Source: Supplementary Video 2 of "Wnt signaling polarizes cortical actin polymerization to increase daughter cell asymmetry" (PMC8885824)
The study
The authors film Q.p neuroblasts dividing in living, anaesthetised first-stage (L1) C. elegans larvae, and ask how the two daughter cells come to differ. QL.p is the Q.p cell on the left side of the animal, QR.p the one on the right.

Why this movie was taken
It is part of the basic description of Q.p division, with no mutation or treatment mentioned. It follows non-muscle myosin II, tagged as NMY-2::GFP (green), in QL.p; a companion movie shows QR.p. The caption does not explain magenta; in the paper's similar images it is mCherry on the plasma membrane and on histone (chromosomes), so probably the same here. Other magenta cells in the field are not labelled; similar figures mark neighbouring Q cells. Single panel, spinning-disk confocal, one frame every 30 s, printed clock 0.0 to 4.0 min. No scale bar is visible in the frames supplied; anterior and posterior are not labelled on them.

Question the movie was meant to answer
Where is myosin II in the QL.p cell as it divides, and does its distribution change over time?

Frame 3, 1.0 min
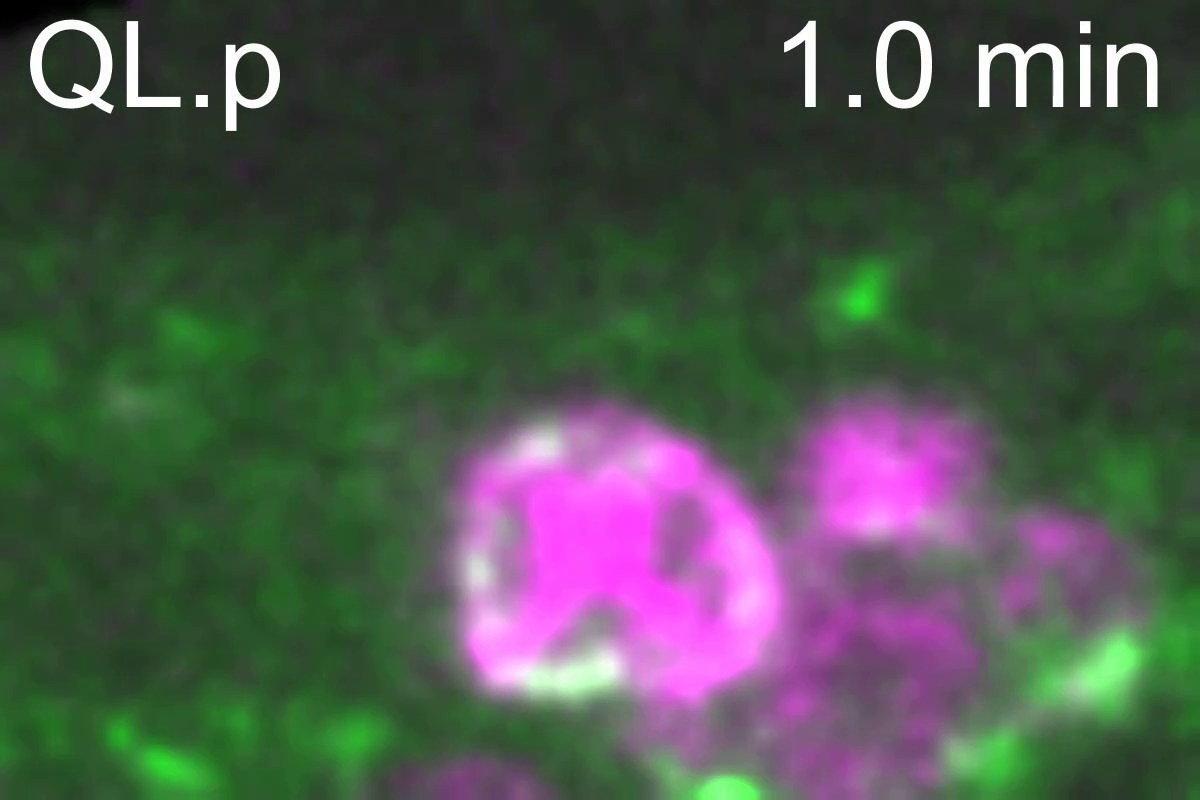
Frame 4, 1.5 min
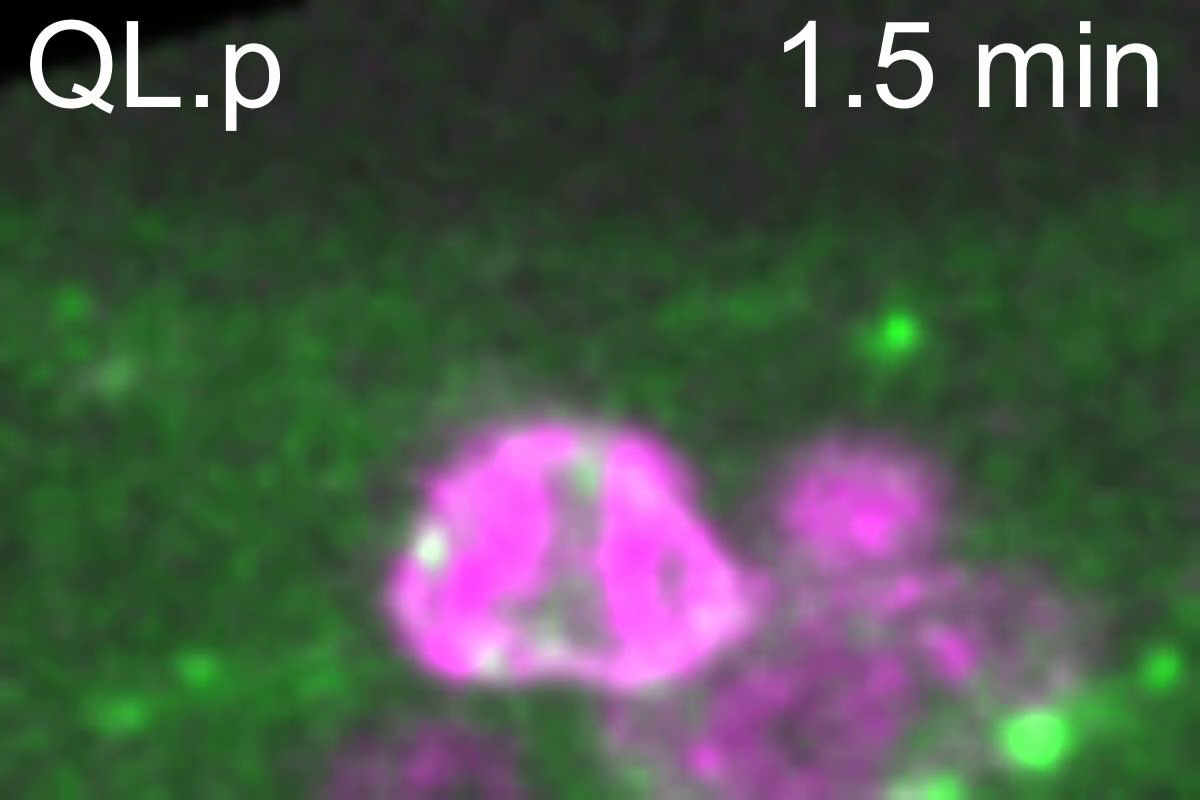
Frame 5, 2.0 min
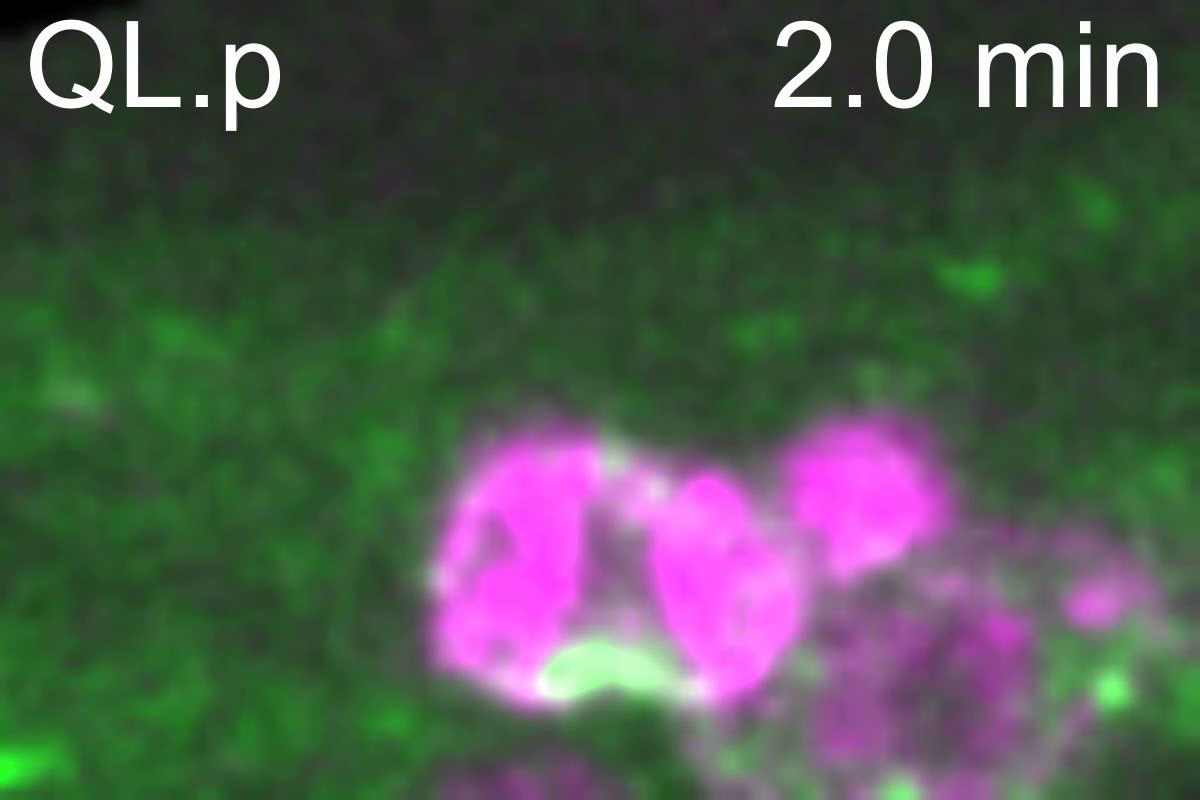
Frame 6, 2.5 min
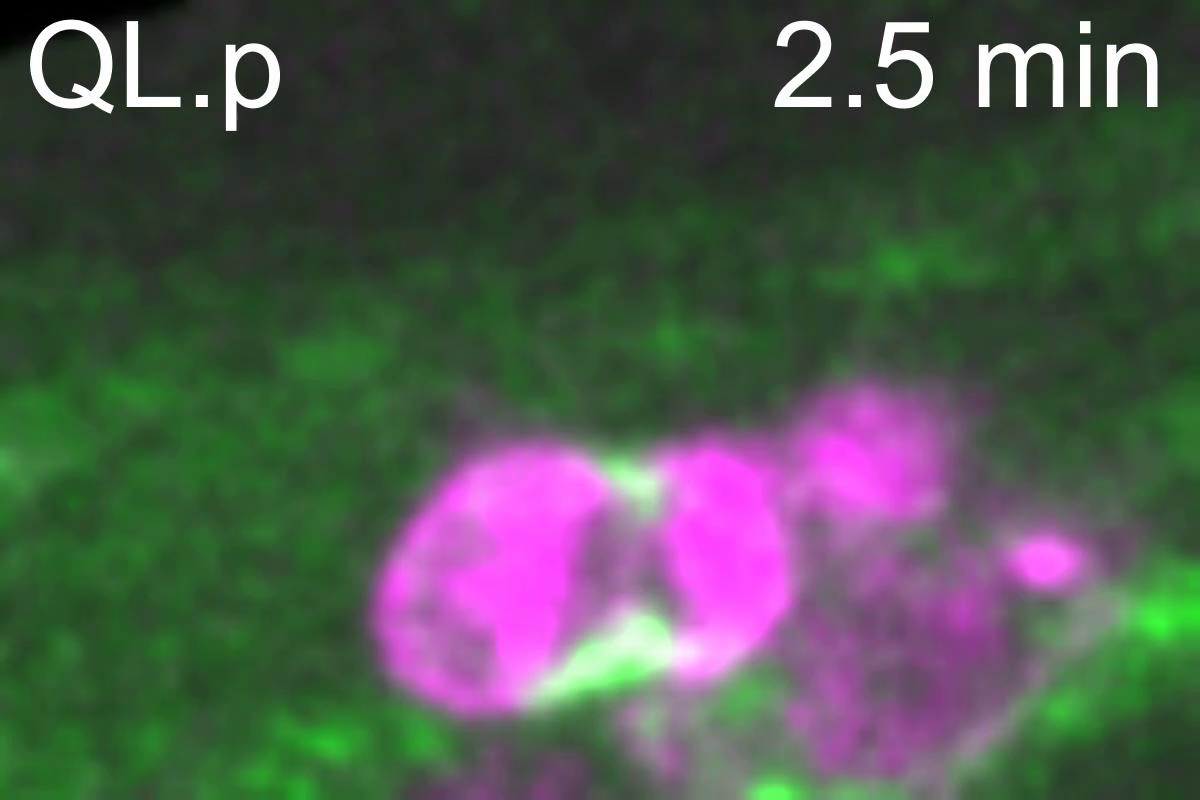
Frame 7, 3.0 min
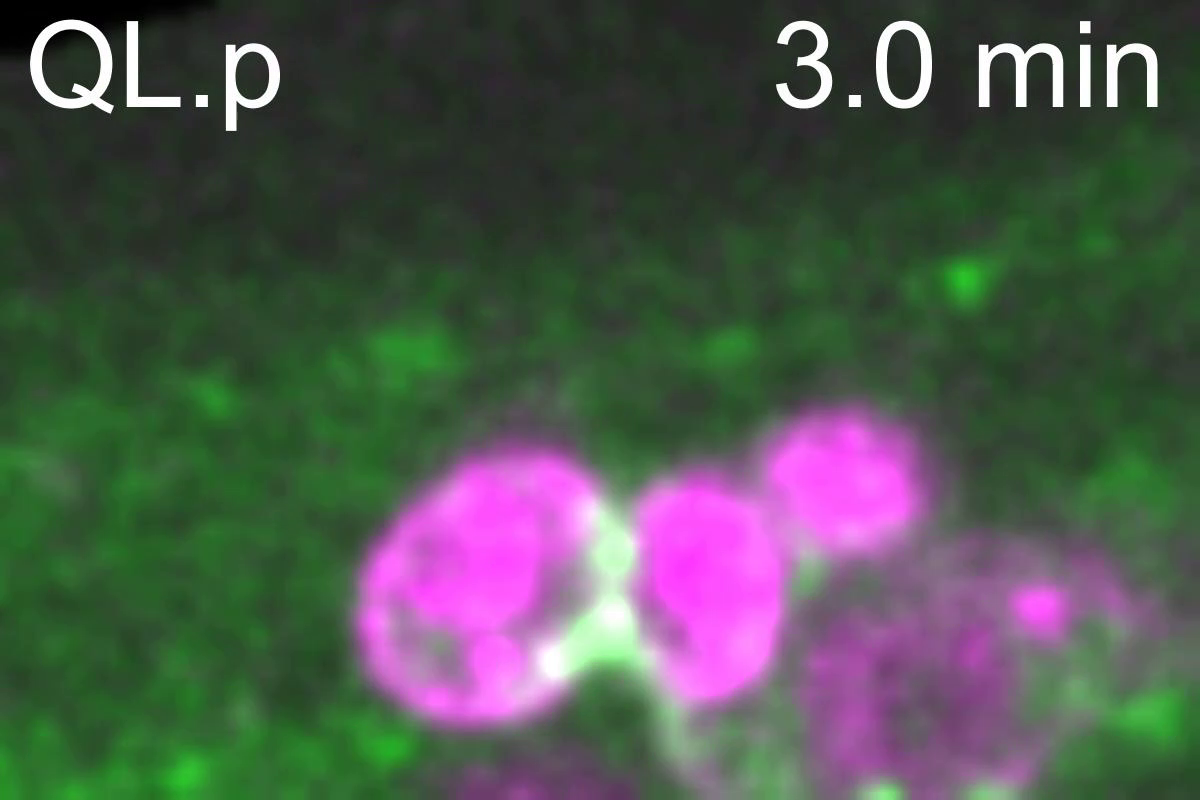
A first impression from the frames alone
The size difference opens abruptly during ring closure, as one pole moves outward. Seen: the halves have similar sections through 2.0 min. By 2.5 min one half has extended at its outer pole, and chromosome-poor cytoplasm has opened between that pole and its chromatid set, while the furrow still lies between the chromatid sets. The sister half, still nearly filled by chromatin, is narrower. Established: unequal size usually comes from an off-centre spindle or from unequal cortical contraction. Inference: late outward growth of one pole, by actin-driven protrusion or by cytoplasm flowing toward a softer cortex, fits better than a plane misplaced from the start. Polar squeezing by myosin at the small end is not supported. The spindle is unlabelled and this is one optical plane.

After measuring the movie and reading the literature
One half of a dividing neuroblast expands late
In this one worm neuroblast the two halves look about equal until the ring is closing, when one half grows outward; the source paper already reports this as a continuous, actin-driven expansion of the front half.

Limits first: this is one cell in one optical plane, with no spindle marker, no labelled actin and no perturbation. Volumes and cause cannot be tested in this movie.

A Q.p neuroblast makes a large anterior daughter that lives and a small posterior one that dies. The first reader saw two similar halves until the ring was closing, then one half pushing out.

That is largely there. The left-to-right area ratio is 0.93, 0.98 and 1.10 at 1.0, 1.5 and 2.0 min, 1.56 at 2.5 min and 1.92 at 4.0 min. The left pole moves from 179 to 251 px from the gap between the halves and stays far out. Three things weaken it. The ratio falls to 1.22 at 3.5 min, and total area rises and falls, as a tilting plane would give. The left half gains about 14,500 px at the step while the right loses about 2,200, so no transfer is visible then. The chromatin-poor space is not new or lasting: some is visible at 2.0 min, and the pole-chromatid distance is back to 104 px by 3.5 min.

In other movies, the ratio about the midpoint rises in 3 of 3 wild-type cells (S1, S3, S5) and in 0 of 2 cells with disrupted actin polarity (S9, S13). Against this, ratios taken at the narrowest width are flat in S1 and S5, although that measure favours the small end early on. The near-equal start appears in 0 of the 3 other wild-type cells. Steps of 31-53% in 30 s occur in S1 and S5 too, while S3 is smoother, so abrupt against gradual stays open.

The interpretation, late outward growth of one pole, is supported at the level of the paper's groups and is its own conclusion. The paper plots progressive anterior expansion in ten QL.p cells, shows that WAVE loss flattens it with the chromosome offset unchanged, and proposes flow through the furrow. Its model figure draws the expanding pole. It also says the spindle starts off-centre, so the offset contributes. Myosin squeezing is unlikely: polar myosin is nearly even and well below the ring, and a later study finds no significant Q.p asymmetry, although nmy-2 mutants do have Q.p size defects.

The nearest paper is the source itself. A residue is that the plate in this cell looks near central against about 1.3-1.45 plotted. In one plane this may be tilt. The finding is ordinary: real, but already the paper's main result.

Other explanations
1. Focus or tilt change makes most of the 2.0-2.5 min step (about 30%; under 5% for the final asymmetry). For: total area rises and falls, ratio dips, neighbour brightness varies, left gains with little right loss. Against: left pole-to-gap stays long afterwards; similar one-interval rise in S5.
2. Off-centre spindle or furrow from the start as sole cause (about 10%). For: 3 of 3 other wild-type movies already have ratios of about 1.5 when first measured; paper plots QL.p metaphase offset of about 1.3-1.45; flat narrowest-width ratios. Against: plate near centre in this cell (about 0.8 at 0.0 min, about 1.05 at 0.5 min, estimated); wve-1 cells keep the offset but end at about 1.2. The paper holds that both offset and expansion act.
3. Myosin squeezing of the small pole (about 5%). For: slight right excess, 50 against 40 at 2.0 min and 28 against 23 at 2.5 min; nmy-2 ts mutants have Q.p size defects. Against: ring reads about 185 (98th percentile; polar 98th percentiles 45-84 at these times); no significant Q.p asymmetry in the modelled data of PMC11125515. Right box may contain neighbour signal; laser ablation or acute loss not testable here.
4. Confinement by neighbours on the right (about 5%). For: small half abuts them here and in S5. Against: in S1 the QR.p cell has no marked neighbour touching the small half. S3 is background-masked and cannot exclude neighbours.

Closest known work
PMC8885824 (source, opened): the nearest. Same cell type, same late expansion of the anterior half, same proposed mechanism, tested with mutants. It differs only in calling the change continuous and in starting from a posterior spindle. Left as new: nothing secure; at most a possible near-equal start and fast step in one cell.
PMC9928585 (passages opened): fly sensory organ precursor, 3D volumes; polar branched actin sets size and re-targeting it in late anaphase still changes size. Different cell; framed as cortical bending rigidity.
PMC11125515 (passages opened): endogenous NMY-2 not significantly asymmetric in Q.p, yet nmy-2 mutants have Q.p size defects. Different question.
PMC5680339 and PMC10331462 (abstract openings only): fly neuroblast myosin flows; apical SCAR/Arp2/3 protrusions.

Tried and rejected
Simple thresholding merged the cell with its neighbours, so contact boundaries were drawn by hand. Hand-drawn furrow lines misplaced the split at 1.5 min, replaced by the chromatid gap. Background phase correlation was inconsistent and not used. Automatic neck finding failed in S3 at 0-2 min, and S1 gave 2.49-3.01 with no trend; S1 was then remeasured by chromatid midpoint and rose. S5 frame 7 is metaphase, where the two-centre split is meaningless (2.13), so it is not used. My first report said S1 was not progressive, S9 and S13 were judged by eye only, and S3 excluded neighbours; the first two are replaced by a check and the last is withdrawn.

